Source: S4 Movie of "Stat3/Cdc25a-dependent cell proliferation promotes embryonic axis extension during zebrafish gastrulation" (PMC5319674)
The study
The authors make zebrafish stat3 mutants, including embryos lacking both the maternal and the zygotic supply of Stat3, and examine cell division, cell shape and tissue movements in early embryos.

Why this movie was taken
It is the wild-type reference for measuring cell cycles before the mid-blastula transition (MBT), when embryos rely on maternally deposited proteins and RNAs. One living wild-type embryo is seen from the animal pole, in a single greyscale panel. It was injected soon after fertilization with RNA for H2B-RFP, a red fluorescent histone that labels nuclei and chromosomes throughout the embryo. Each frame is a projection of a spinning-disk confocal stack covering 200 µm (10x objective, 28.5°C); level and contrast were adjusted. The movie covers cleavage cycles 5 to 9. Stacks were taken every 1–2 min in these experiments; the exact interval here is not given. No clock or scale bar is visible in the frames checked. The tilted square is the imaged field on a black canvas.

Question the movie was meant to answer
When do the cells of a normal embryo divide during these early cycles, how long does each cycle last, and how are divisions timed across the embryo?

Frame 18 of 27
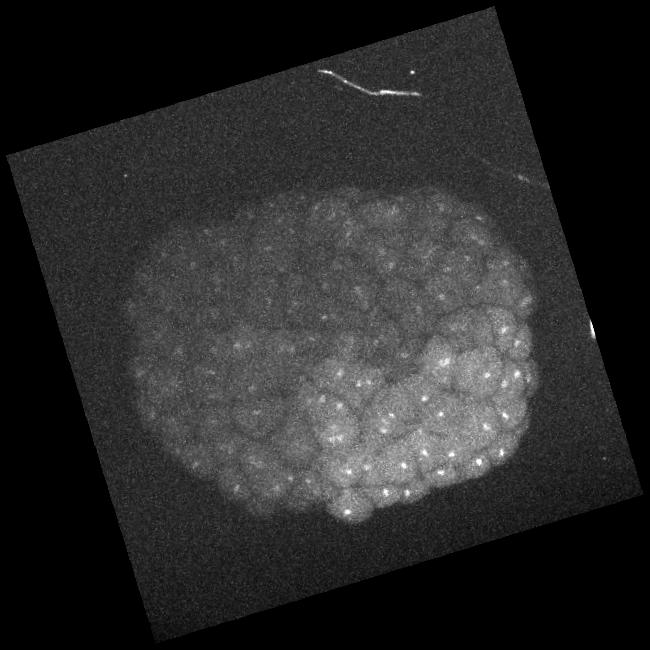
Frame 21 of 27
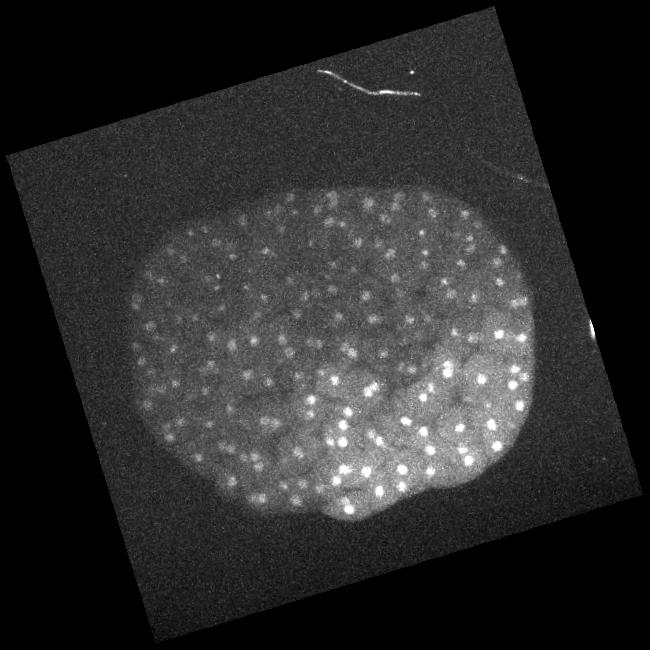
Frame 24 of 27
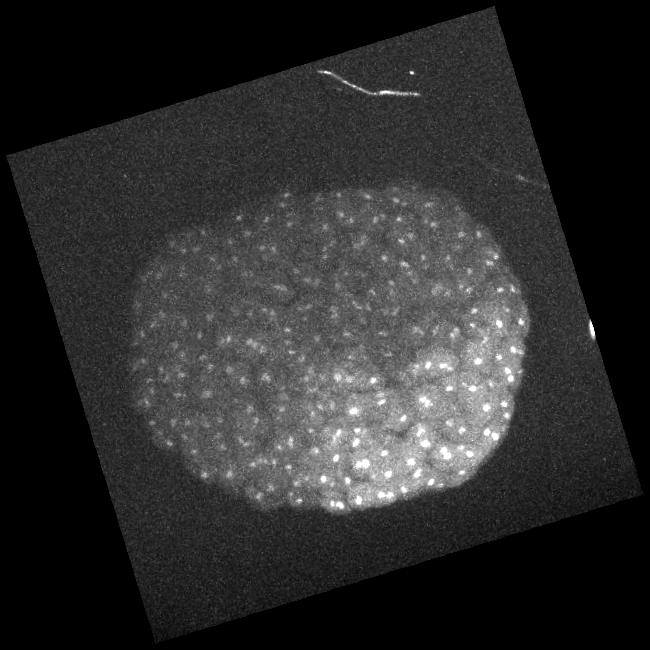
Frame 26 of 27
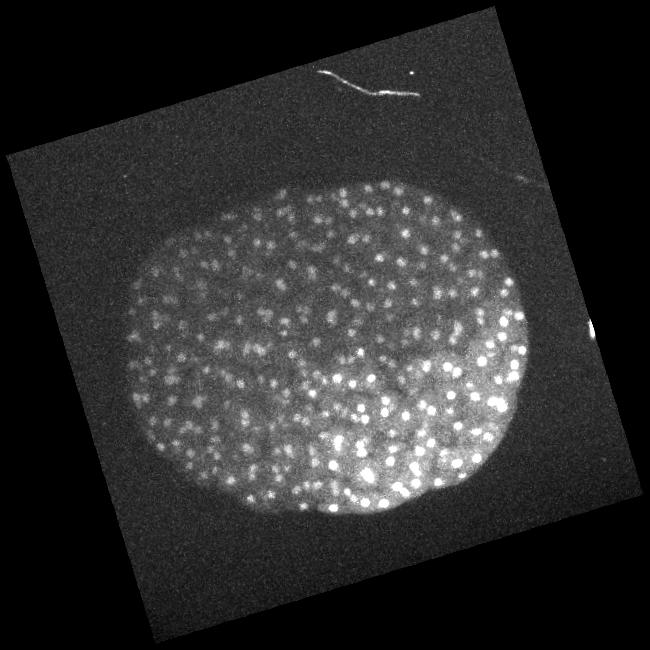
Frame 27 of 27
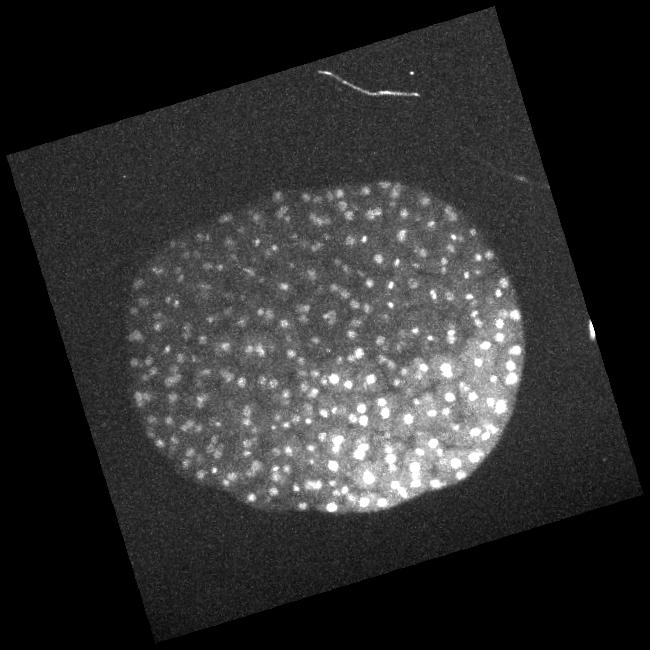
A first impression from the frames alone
Cells with the most H2B-RFP divide slightly late, and the lag does not clearly grow. At frame 17 many dim cells hold separating chromatin pairs while most bright cells keep one compact mass. At frame 22 dim cells show bar-like plates while bright cells mostly show rounder masses. At frame 27 dim cells are condensing while nearly all bright nuclei stay broad. The lag stays at about one frame or less over two to three cycles. A uniformly slower cycle should add to the lag each round, so this looks more like a phase offset, although coarse sampling could hide slow growth. Histone supply is known to affect chromatin and MBT timing in early embryos, so the label itself may disturb the wild-type reference. Position, cell size and saturation of the bright nuclei are alternatives.

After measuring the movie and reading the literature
One brightly labelled patch divides slightly late
In one normal zebrafish embryo, most cells in the patch carrying the most fluorescent histone had not yet separated their chromosomes at a moment when most other cells had, but one patch in one embryo cannot show whether the label, the cells' ancestry or their position causes it.

The tests that would settle cause, such as a bright clone elsewhere or a histone-free RFP, cannot be run on this material. There is one bright sector, in one embryo.

The sector carries more than twice the cytoplasmic H2B-RFP of dim cells, and its edge follows cell borders. The first reader said it divides late by one frame or less over two to three cycles, without growth of the lag.

At one mitosis this is well supported. In shuffled crops with brightness, clipping and noise matched, 16 of 19 bright nuclei were still one compact mass at frame 17, against 10 of 27 dim nuclei (p = 0.002). Loss of chromatin contrast agrees after equal clipping (0.82 dim, 0.93 bright). At frames 11-12 the direction is the same with few cells (6 of 10 against 7 of 29, p = 0.056; contrast p = 0.01). At frames 6-7 there is no difference, with five bright nuclei.

The later claims fail. At frame 22, 97% of bright nuclei are saturated and equal clipping removes the difference (0.84, 0.86). At frame 27, 98% are saturated. Fitted lags have intervals including zero, so a fixed offset cannot be told from a slower cycle.

Evidence on cause is mixed. At frame 16-17 one of three disjoint dim patches (14 nuclei) shifts almost as much as the bright sector, +0.10 against +0.11, which shows that label is not needed for an offset of this size. At frames 11-12 no dim patch does so (largest +0.03). Over all cells label correlates with lateness (rho 0.49 and 0.41 after clipping), and within dim cells at frames 11-12 too (0.40, p = 0.02), but not significantly within dim cells at 16, nor within bright cells, nor in the unscaled dim data. Cells next to the sector are late at 11-12 but not at 16-17, so the edge is neither a proven step nor a gradient. The evenly labelled mutant embryo mixes mitotic phases by eye, although its patch statistics are weak.

Regional pseudo-waves in these cycles are published. Extra histones in zebrafish delayed transcription with a cell cycle effect excluded by counting, too coarsely for minutes. I favour an ordinary lineage or regional offset (0.62) and leave reporter-induced delay possible (0.13-0.15). The source paper's relevant text and figures plot averages and do not report it.

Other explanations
1. Saturation and display. FOR: it removes the frame 22 difference and makes frame 27 unreadable; display level drops between frames 13 and 14. AGAINST: frame 17 survives equal clipping and masked scoring (16 of 19 vs 10 of 27). As sole cause at frame 17: about 0.08.
2. H2B-RFP or its RNA delays mitosis. FOR: the most labelled cells are late at 1 mitosis clearly and 1 weakly; rho 0.49 and 0.41 over all cells, and 0.40 within dim cells at mitosis 11 after equal clipping. AGAINST: no trend within bright cells (rho -0.10, -0.04), none significant within dim cells at 16 or in raw data at any mitosis; a low-label patch shifts as much at 16; excess core histones in zebrafish delayed transcription with cell cycle effects excluded by cell counts (PMC5451213), a test too coarse for 1-3 min. About 0.15.
3. Smooth position gradient. FOR: near cells late at 11-12. AGAINST: 4 near dim cells not late at 16-17; n too small. Included in the favoured account.
4. Distance to margin. AGAINST: bright margin 0.99 (8) and interior 0.92 (12) both late at 16-17. About 0.04.
5. Cell size. FOR: sector cells look large early. Spacing bright vs dim 46.7/45.7, 29.7/34.6, 23.8/22.8 px is inconsistent; volume not measured. About 0.05.
6. Plates seen face-on could look round at frame 22; inseparable in projections.
7. Slower cycle in the sector rather than a fixed offset: not excluded.
Remaining: other, about 0.06.

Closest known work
Nearest: PMC13680386 (opened), fixed zebrafish embryos; cells in cycles 7-9 meta-synchronous, half-maximal synchrony at ~100 um in cycle 7, pseudo-waves in cycles 8-9. Same: neighbours share phase, regions differ before the MBT. Left as new: that the late region in this embryo is the one with most H2B-RFP, n = 1 sector.
PMC5451213 (opened): excess core histones delay zebrafish transcription; cell counts used to exclude a cell cycle effect. Same: extra histone in zebrafish. Differs: four-histone protein cocktail, whole embryo, no minute-scale mitosis timing.
PMC3131289 (opened): medaka divisions lose synchrony from division 5, with unequal cell volumes. Same: early asynchrony in a fish. Differs: species, no histone label.
PMC5319674 (opened): source.
PMC5505860 (not opened, abstract): Chk1 and Drf1 at the Xenopus MBT; background.
Searches on H2B reporter dose and cleavage timing returned no match among listed papers.

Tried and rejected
Half-maximum nuclear area: confounded by saturation after frame 19. Raw contrast ratios: differences halved or vanished after equal clipping. Sub-frame lag fits: random splits of dim cells spread about +/-0.3 frame, so lag growth is unresolvable. S5 patches: barely beyond permutation range. Frame 27 condensation by position: no robust gradient. My earlier reading of a sharp step at the sector edge and no dose relation was dropped after a check: near cells are late at 11-12 and dim cells show rho 0.40 there after clipping. The masked scoring had one scorer who had already seen the movie, and nuclei in a clone are related, so p values overstate certainty.

